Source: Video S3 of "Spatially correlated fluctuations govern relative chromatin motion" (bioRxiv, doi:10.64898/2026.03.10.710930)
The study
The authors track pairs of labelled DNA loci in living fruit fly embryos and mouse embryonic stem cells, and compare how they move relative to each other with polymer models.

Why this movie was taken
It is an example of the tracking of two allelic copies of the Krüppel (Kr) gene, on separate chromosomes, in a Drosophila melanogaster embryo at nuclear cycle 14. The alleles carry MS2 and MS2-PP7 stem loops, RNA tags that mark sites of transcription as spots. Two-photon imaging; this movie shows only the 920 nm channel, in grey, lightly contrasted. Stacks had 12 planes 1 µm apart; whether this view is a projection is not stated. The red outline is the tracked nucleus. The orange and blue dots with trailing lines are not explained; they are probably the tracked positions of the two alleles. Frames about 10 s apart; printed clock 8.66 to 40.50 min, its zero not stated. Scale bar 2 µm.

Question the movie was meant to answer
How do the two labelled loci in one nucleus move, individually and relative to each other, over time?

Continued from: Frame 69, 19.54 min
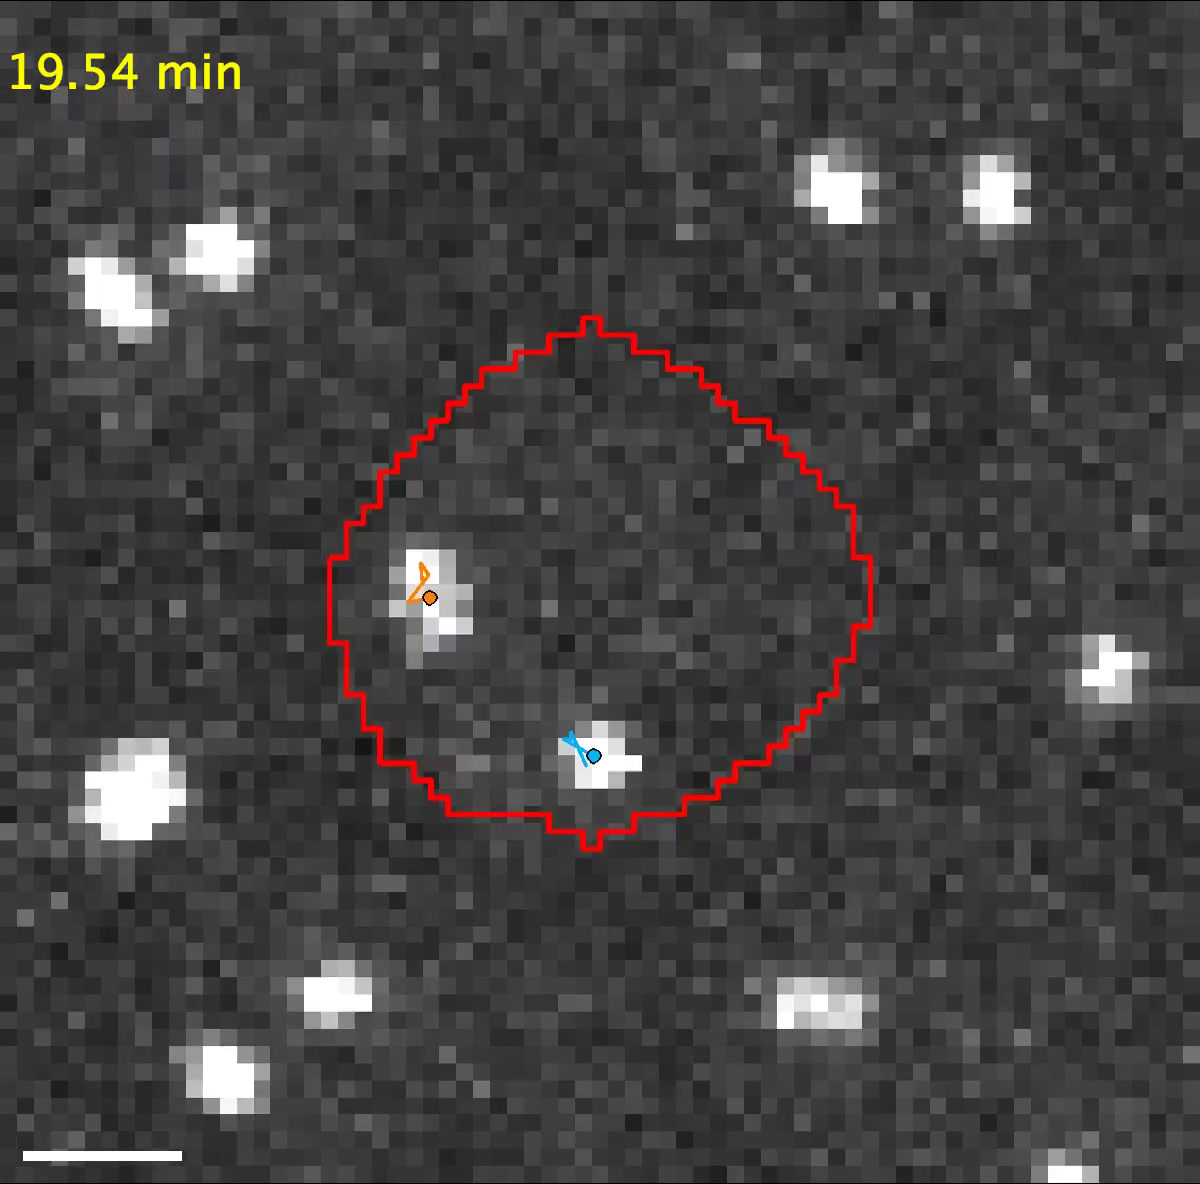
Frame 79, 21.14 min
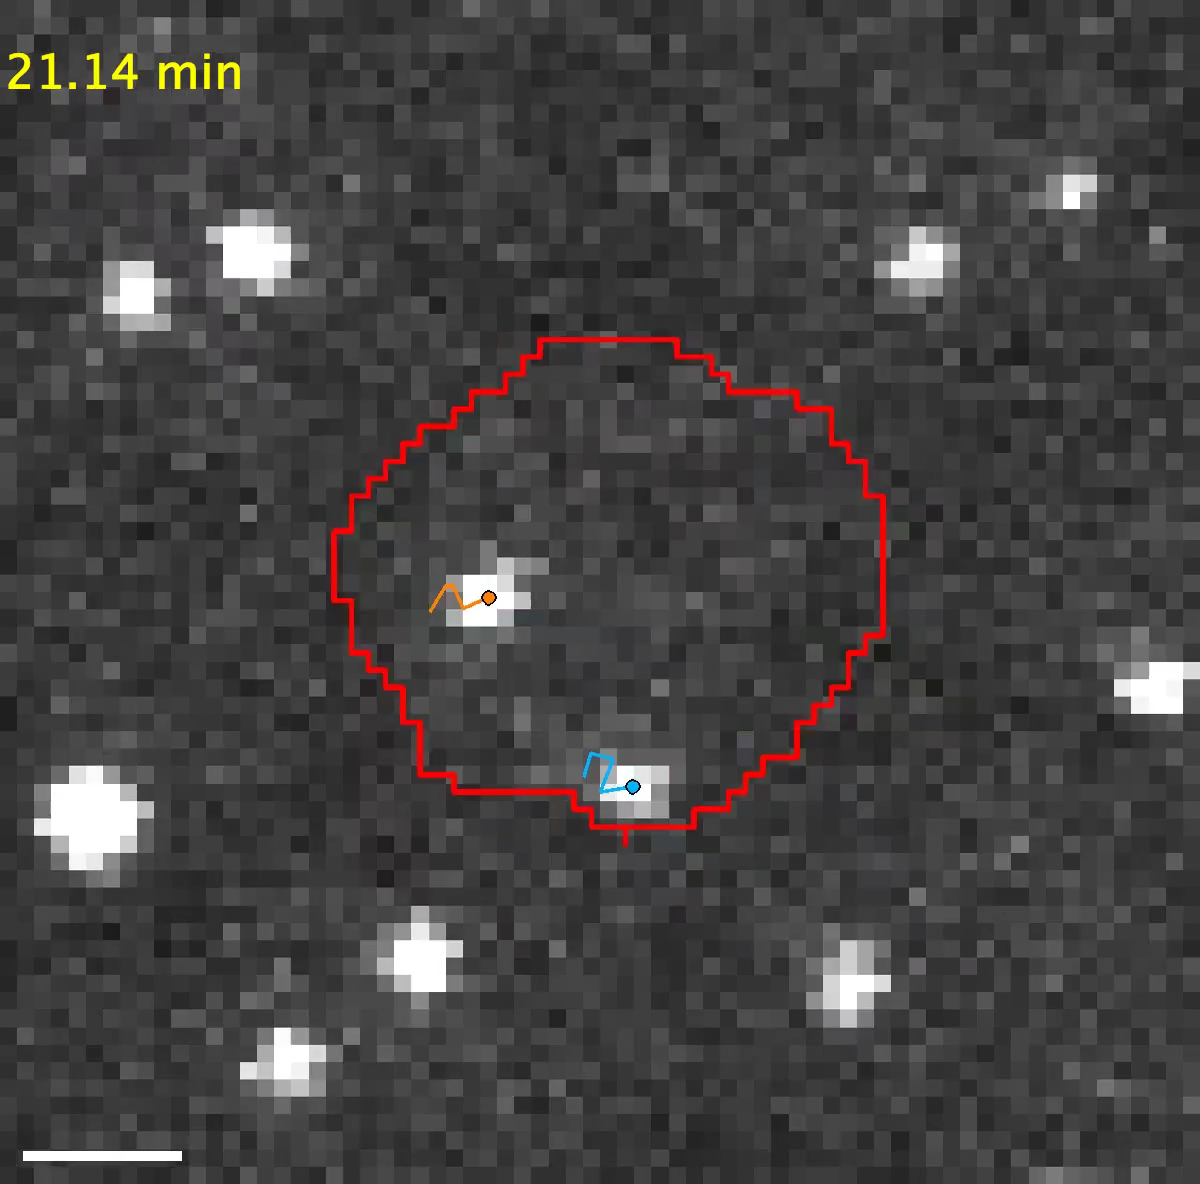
The Krüppel alleles settle into a quiet spell: their in-plane separation stays between about 2.7 and 3.1 µm. Around 20.8–21.1 min both, and most neighbouring spots, appear to shift the same way by up to half a micrometre, then jump back at the next step. Much of this comes from the view being re-centred on the tracked nucleus, so it should not be read as chromatin or tissue movement. What remains is smaller: the upper allele drifts a few tenths of a micrometre inward from the nuclear margin, while its partner stays beside the envelope, and the line joining them turns by about 10°. Each locus therefore keeps some motion of its own, with no sign of pairing.

Both remain transcribed, but the lower allele is dimmer throughout, at roughly two thirds of its earlier brightness, probably because fewer polymerases are on the gene. One upper right neighbouring spot fades over about a minute and stays small, perhaps for the same reason.

The upper allele is compact again by 19.86 min, so its elongation reflected a fleeting separation of sister chromatids or motion during acquisition. A large neighbouring spot elongates similarly at 20.34 min, then rounds up; it may hold two unresolved, close alleles.

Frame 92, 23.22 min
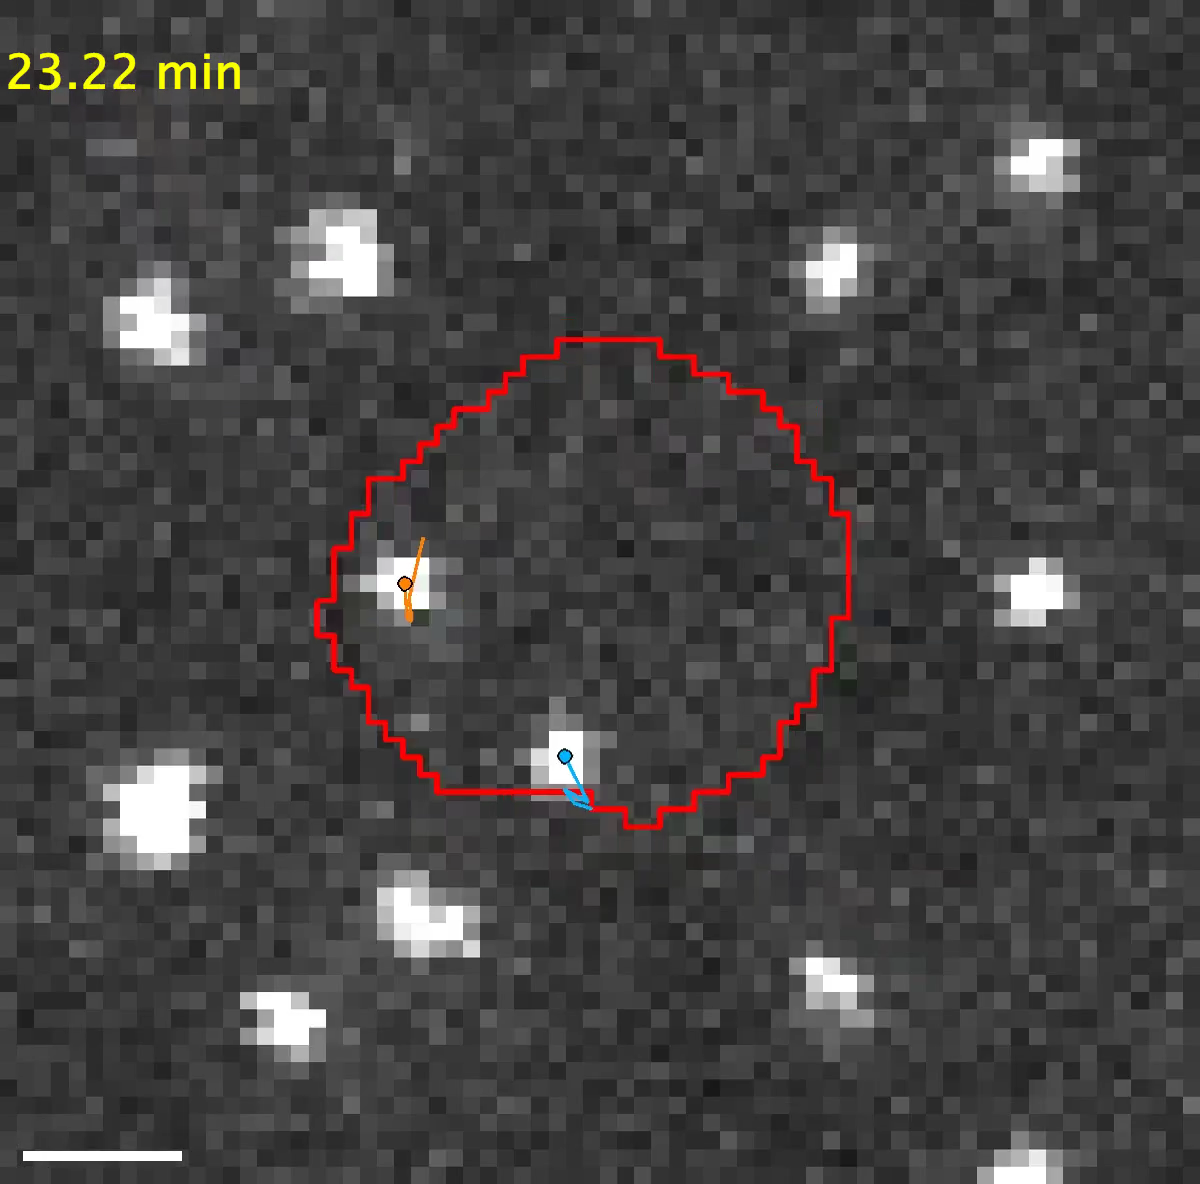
The upper Krüppel allele makes a brief excursion, and its chromatin pulls it back almost as fast. Separation stays near 2.8–3.2 µm until 22.10 min, jumps to about 4.0 µm at 22.58 min, the widest projected distance so far, then returns to about 2.9 µm by 22.90 min. In that return the upper allele moves about 1.1 µm along its side of the nucleus, while its partner beside the envelope shifts only about 0.25 µm. Neighbouring loci do not share the jump, so whole-embryo movement cannot explain it. Elastic recoil of the chromosome, with random or active kicks, is likely; brief nuclear tilting remains possible.

Over the interval, the upper allele also drifts back toward the nuclear margin, undoing part of its inward excursion. Both alleles keep transcribing.

The neighbouring spot that had shrunk brightens again from about 21.8 min while its probable partner dims, then recovers. These opposite changes suggest allele-specific bursts or independent shifts in depth, so the earlier fading was not lasting shutdown.

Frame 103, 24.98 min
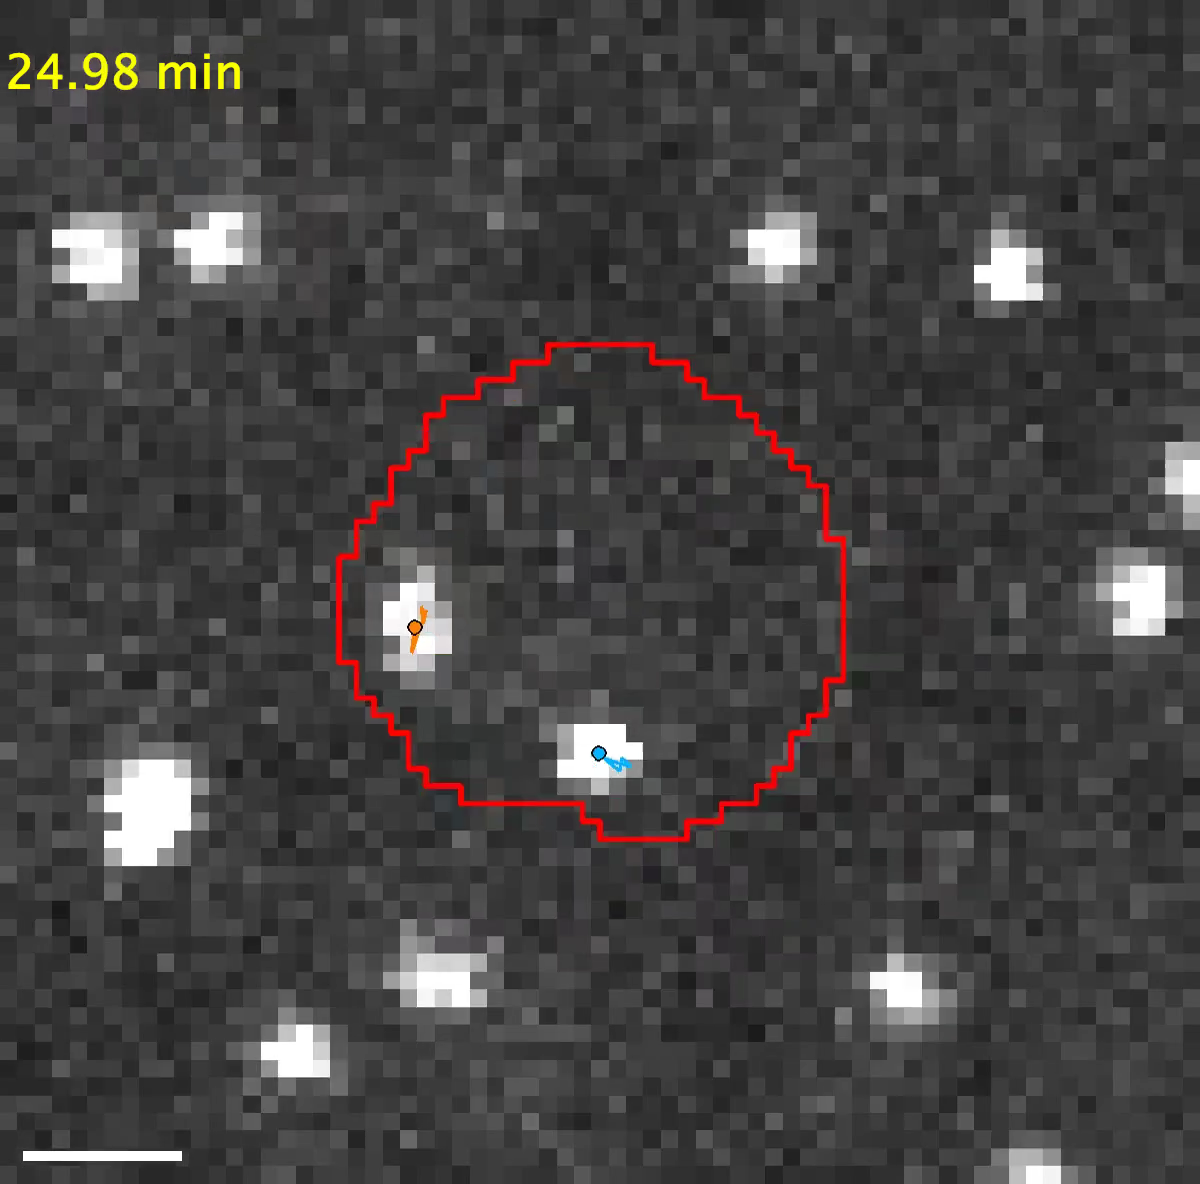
Both Krüppel alleles keep transcribing and stay unpaired, and their chromatin is again stretched and then recoils. Their in-plane separation creeps from about 3.0 to 3.1 µm, peaks near 3.5 µm at 24.02 min and falls to about 2.8 µm by 24.34 min. It ends near 2.8 µm, so this is another fluctuation around the same held-apart arrangement, smaller than the 4 µm excursion before it. The lower allele sits slightly farther from the nuclear margin than before.

The line joining the alleles turns by about 12°. Two neighbouring loci, probably one nucleus's alleles, turn the opposite way by over 30° while staying about 3 µm apart. Opposite turns rule out whole-field rotation; individual nuclei may rotate, or their loci may shift independently.

Another probable pair closes from about 2.5 to 1.5 µm within 20 s and remains near that distance without merging, perhaps a slower partial approach.

The upper allele is elongated again at 24.98 min, and a lower neighbouring spot splits briefly at 24.66 min. Sister chromatids or motion during acquisition remain possible explanations.

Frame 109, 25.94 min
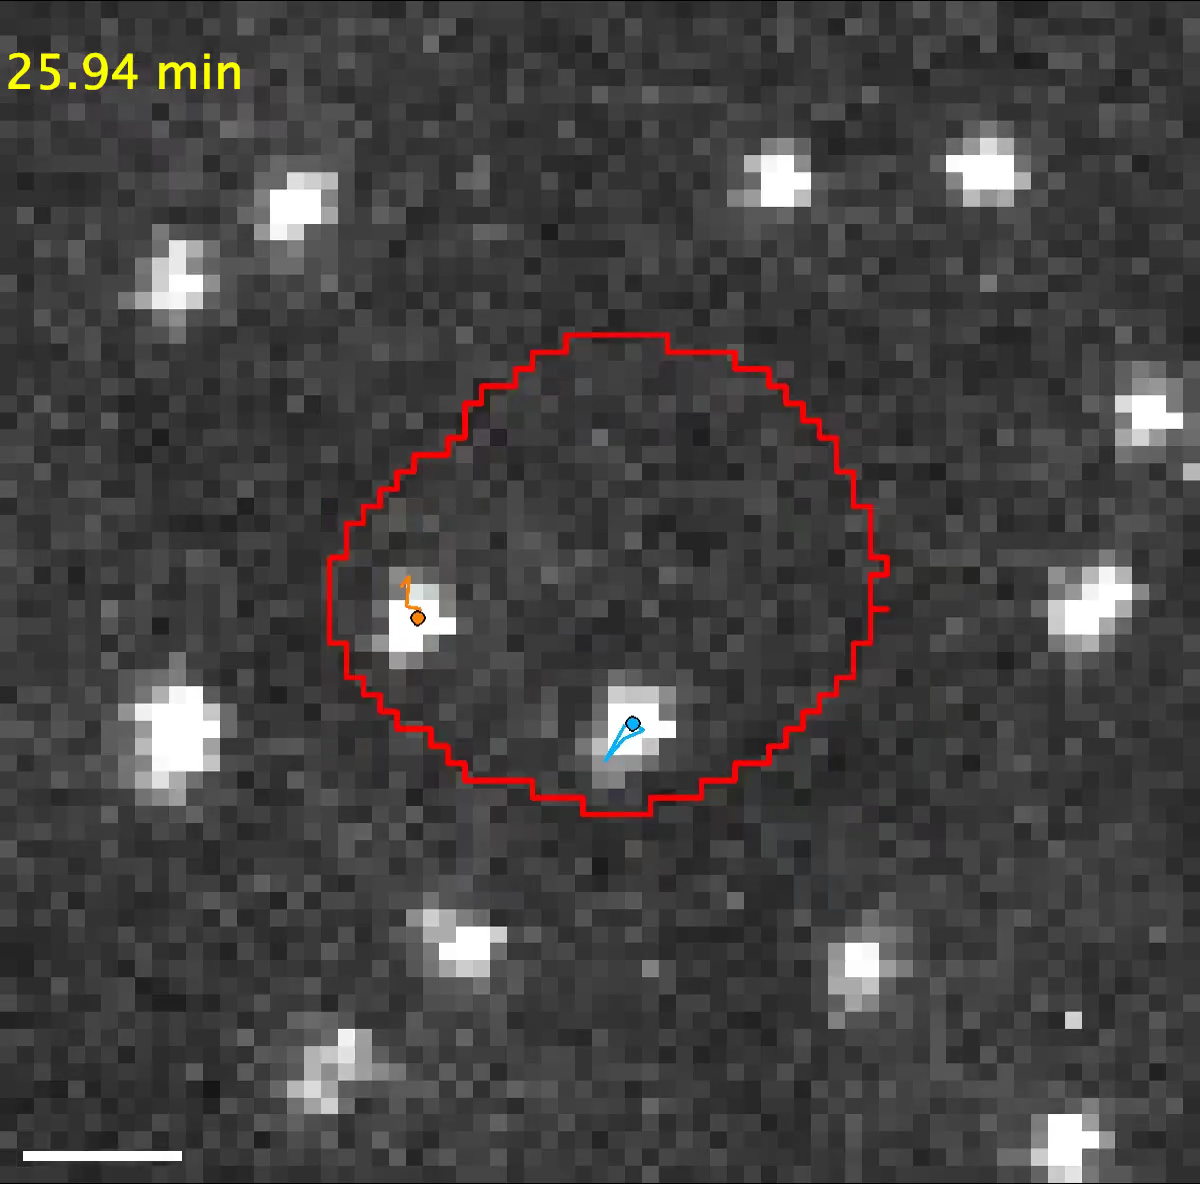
The Krüppel chromatin stretches and partly recoils again, with both alleles transcribing and unpaired. Their in-plane separation rises from about 2.8 to 3.3 µm in one time step, peaks near 3.45 µm at 25.46 min, then falls to about 3.0 µm. The upper allele hops roughly 0.6 µm along its side of the nucleus and returns. Its partner darts briefly toward the nuclear margin, doubles back and ends a few tenths of a micrometre away from its starting point. These out-and-back steps fit kicks opposed by the tethering chromosome.

A probable pair in the nucleus to the right opens from about 1.3 to 2.6 µm within 20 s, so its closeness was not stable pairing either. Many neighbouring spots shift the same way in the last step; the view following the tracked nucleus accounts for part of this, so single tracks at that step overstate how far each locus moved.

The upper allele is compact again by 25.30 min, while one lower neighbouring spot splits into two lobes at 25.94 min. Such brief changes remain ambiguous between sister chromatids and motion during acquisition.

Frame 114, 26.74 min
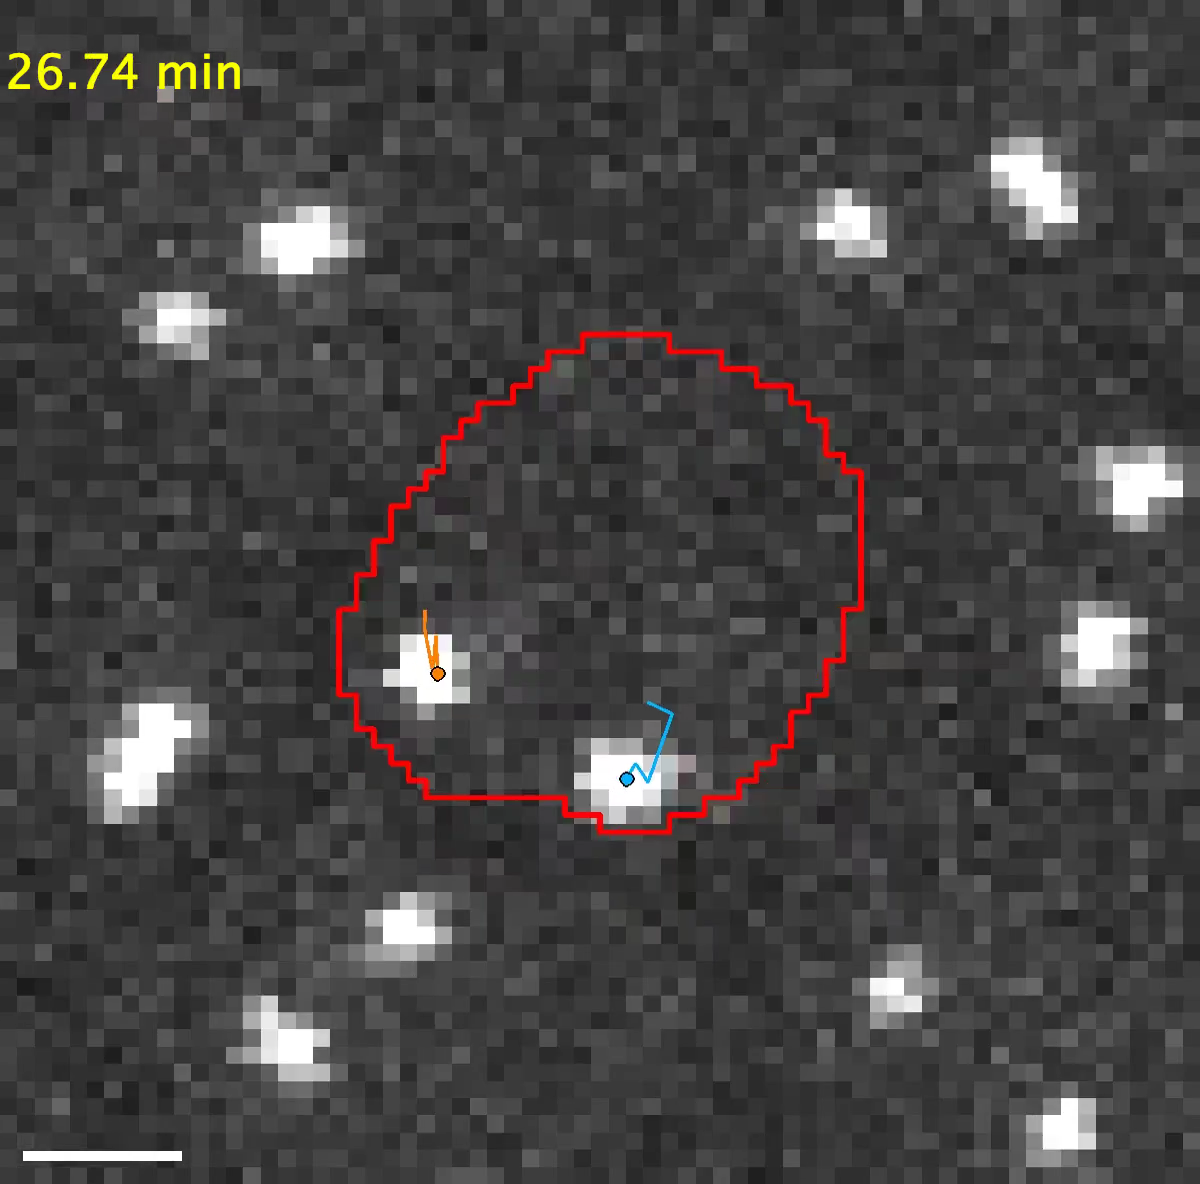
Both Krüppel alleles keep transcribing and stay unpaired, and their separation changes little: from about 3.0 µm it rises to 3.3 µm at 26.26 min, then falls to about 2.7 µm. In the view both alleles slide about half to three quarters of a micrometre the same way, most abruptly between 26.26 and 26.42 min. About 0.4 µm of that is the view re-centring on the tracked nucleus, so it is not travel of the loci through the nucleoplasm. Within the nucleus each allele moves only about 0.3–0.4 µm, the lower one toward the margin, and both keep the usual back-and-forth jitter.

This is a case where individual tracks suggest coordinated motion while the vector between alleles shows an ordinary, small fluctuation. Any genuine shared motion, such as nuclear rotation or tilting, must be smaller than the shared step.

The large neighbouring spot stays elongated and tilts by 26.74 min. This persistence strengthens the earlier suggestion that it holds two close alleles, perhaps paired, though overlap at different depths remains possible. The lower spot that had split is compact again by 26.10 min.

